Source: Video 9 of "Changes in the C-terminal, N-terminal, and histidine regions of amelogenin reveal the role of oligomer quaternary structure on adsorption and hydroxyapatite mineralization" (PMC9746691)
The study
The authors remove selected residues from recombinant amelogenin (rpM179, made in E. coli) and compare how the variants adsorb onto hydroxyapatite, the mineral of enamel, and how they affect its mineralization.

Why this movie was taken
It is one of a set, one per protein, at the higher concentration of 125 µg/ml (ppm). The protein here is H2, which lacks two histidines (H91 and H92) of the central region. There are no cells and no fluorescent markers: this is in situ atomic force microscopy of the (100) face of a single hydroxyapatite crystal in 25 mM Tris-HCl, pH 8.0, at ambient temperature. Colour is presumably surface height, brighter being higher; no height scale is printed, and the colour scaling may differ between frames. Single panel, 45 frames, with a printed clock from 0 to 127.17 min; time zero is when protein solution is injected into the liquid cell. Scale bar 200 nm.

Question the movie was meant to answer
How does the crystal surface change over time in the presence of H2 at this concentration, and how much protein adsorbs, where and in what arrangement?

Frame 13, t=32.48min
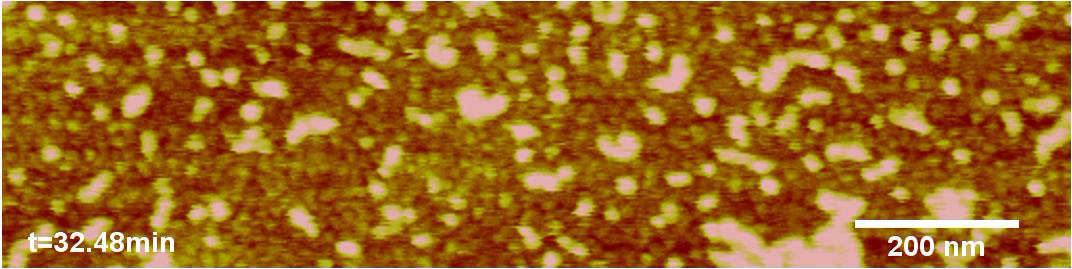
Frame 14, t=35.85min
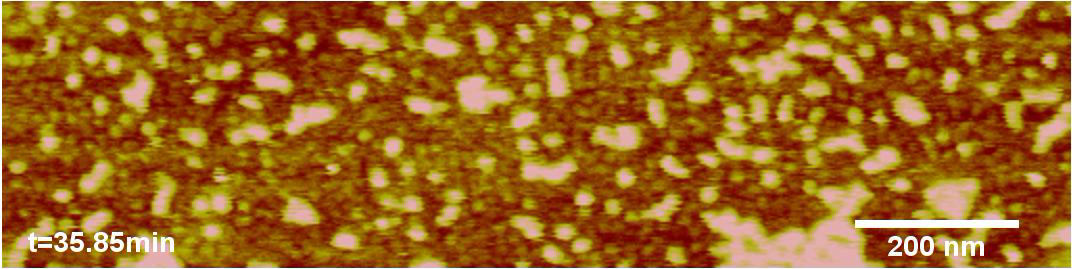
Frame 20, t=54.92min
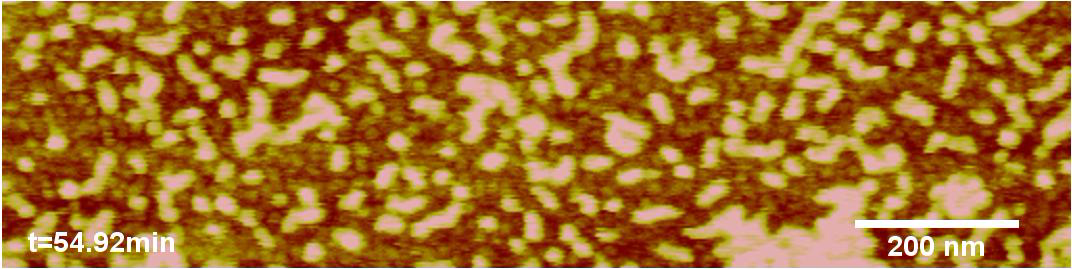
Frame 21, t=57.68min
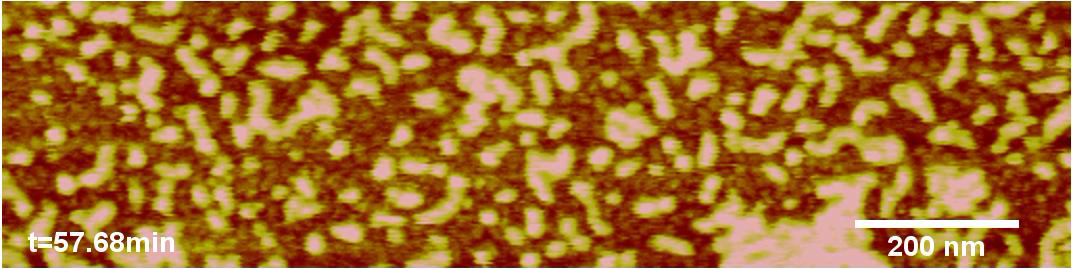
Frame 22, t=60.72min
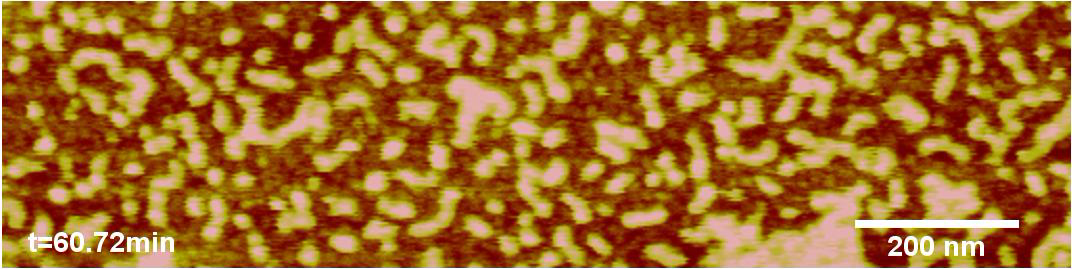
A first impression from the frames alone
Upper-tier H2 grows as curved strands of near-fixed width, giving a labyrinth and not islands. Clusters lengthen, bend, branch and close into loops but mostly stay about one cluster wide (about 18 nm including tip broadening), even as raised cover rises from about 19% to 60%. Simple lateral attraction should favour compact islands. Width selection could come from end-biased contacts, pinning to the carpet, or attraction limited by longer-range interference. Electrostatic repulsion alone seems unlikely to act across gaps of this size, because screening in 25 mM Tris should be only a few nanometres and amelogenin has low net charge near pH 8. Ribbons of roughly similar width are known for amelogenin with calcium and phosphate, so ions released by the crystal might promote a ribbon-like mode. That link is speculative.

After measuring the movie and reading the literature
Enamel protein's second layer grows as wormy strands
In one movie of a hydroxyapatite crystal already carpeted with a mutant enamel protein, a second tier of protein grows into short bent strands and loops that slowly thicken and gain about as much at their sides as at their tips, much as if particles stuck where they touched and then hardly moved; that cause is modelled, not tested.

The cause of this pattern is untested: only movies and simulations were available, and the key growth test covers one H2 movie.

H2 amelogenin first carpets the crystal within minutes, then a second tier builds on top. The first reader saw this tier grow as bent, looping strands about one cluster wide and asked what fixes the width.

The strands are real. Between frames 13 and 45 raised cover climbs from 18 to 59%, separate objects fall from 71 to 18, and closed loops appear. In 7 of 7 frame pairs, 82-91% of occupied pixels persist. The width is not fixed: it rises from about 19 to 25-27 nm, and at sites in 48 followed strands from 18.5 to 25.4 nm, partly by merging. Random overlapping discs give a similar width trend, so width alone demands no selection mechanism.

Where does new protein go? In 6 of 6 frame/lag sets, strand ends gain no more than sides (0.87-0.99). The same code returns 2.95 on simulated end growth. Losses, however, are rarer at ends, so a weak net end preference (roughly 1.0-1.3) remains possible. Strong end-biased assembly is disfavoured.

Purely random deposition is also insufficient: the pattern is anticorrelated at 26 nm in 4 of 4 frame groups and gains concentrate beside existing protein. A minimal model in which dots stick on contact and never rearrange gives similar widths, mid-course object counts, anticorrelation and end/side ratio without repulsion. It misses several features: real strands are more elongated and less solid, close more loops, merge more completely, and gain less at 6-12 nm. Attraction with pinning is therefore the best available account, at about 60%, and sliding or pinning of particles is inferred, not seen. Longer-range interference was not separately simulated.

Of five other movies opened, one (Delta, 125 ppm) has similar strands, though without the 26-nm dip. H8 shows dots and short rods. SEKR, wild type and low-dose H2 show no strand tier. Each is one movie; H3 was seen only as stills.

The paper plots the second-layer coverage (Fig. 3B) and prints the strands (Fig. S3C). In the text I read it does not describe or measure their shape. Published amelogenin ribbons are 16.7 nm wide but need calcium and phosphate, take days and reach tens of microns. Apparent width, inflated by a tip of radius up to 10 nm, is a weak link to them.

What is left as new is modest: a measured but ordinary morphology, with a small unexplained excess of elongation.

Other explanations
- End-biased contacts (strong): against, 0.87-0.99 against 2.95 in the control. The control is an extreme chain model; a weak bias (net up to about 1.3) is not excluded. 10%.

- Random deposition blurred by the tip (the reader's refuter): gives a similar width trend (18.7 to 24.6 nm), end/side 0.99 and hole counts, but not the dip, elongation or low gain at 9-20 nm (0.08 flat in the model). It suffices for width, not for the whole pattern. 10%.

- Pure hard-core exclusion: gives a dip, but widths mostly stay 18-20 nm at cores 14-17, with too many objects; core 14 gain is not depleted beyond 9 nm. 3%.

- Attraction with relaxation to compact islands: model widths reach 34-36 nm at cover 0.58 against 26.8 nm in the data; its end/side ratio (0.94) does not separate it. 3%.

- Attraction limited by longer-range repulsion: compatible with the dip and depleted gap, but the sticking model gives both without repulsion. Higher gain beyond 25 nm comes from a few frames and pixels and is absent in Delta. Not separately simulated. 10%.

- Ion-driven amelogenin ribbons: no calcium or phosphate was added; strands are short, bent and branched. Ions released by the crystal are untested. 4%.

- Imaging artefact: tip radius <10 nm inflates widths and some gap darkening may be flattening. Persistence and absence in SEKR, rpM179 and low-dose H2 movies argue against the strands themselves being artefact; no tip deconvolution was possible.

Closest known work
- Nearest: PMC9746691 (source, opened): same movie, coverage plotted, pattern printed in S3C. What is left as new: the strand shape measured, the width shown to rise, and no strong end bias. It reports a second-layer Hill coefficient of 2.11 for H8 and 0.42 for rpM179; none for H2.
- PMC4806362 (opened, passages): full-length human amelogenin ribbons 16.7 nm wide, 3.4 nm high, tens of microns long, over days, needing calcium and phosphate; peptide 14P2 ribbons elongate at 5 nm/min on mica. Same: similar apparent width. Differs: ions, length, parallel order, and a lower tier of protein here.
- PMC3184955, PMC7216246, PMC9795176 (not opened, search openings only): amelogenin or peptide assembly; no second tier mentioned in the openings.
- Tao et al. 2019, cited by the source: not found, not read.
- Ramified clusters from irreversible sticking: general knowledge, no paper opened.

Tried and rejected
- Skeleton median width was unstable because of spurs; replaced by opening width and fixed-site width.
- Fourier wavelength: peak not stable.
- 'Deposits arrive already elongated': only 4 of 29 newly appeared isolated objects had aspect ratio >1.8. Capsule-deposition models did not fit better overall.
- Long-range repulsion from gain beyond 25 nm: few pixels, few frames, absent in Delta.
- Otsu on low-dose H2 late frames and rpM179 picks labels, and on SEKR picks carpet texture; those rows of a check are not used. H8's aspect ratio there is not used either.
- Skeleton-width spread in a check is inflated by spurs and not interpreted.
- A second sticking variant with 45-nm capture gave end/side 1.05 and too few objects.

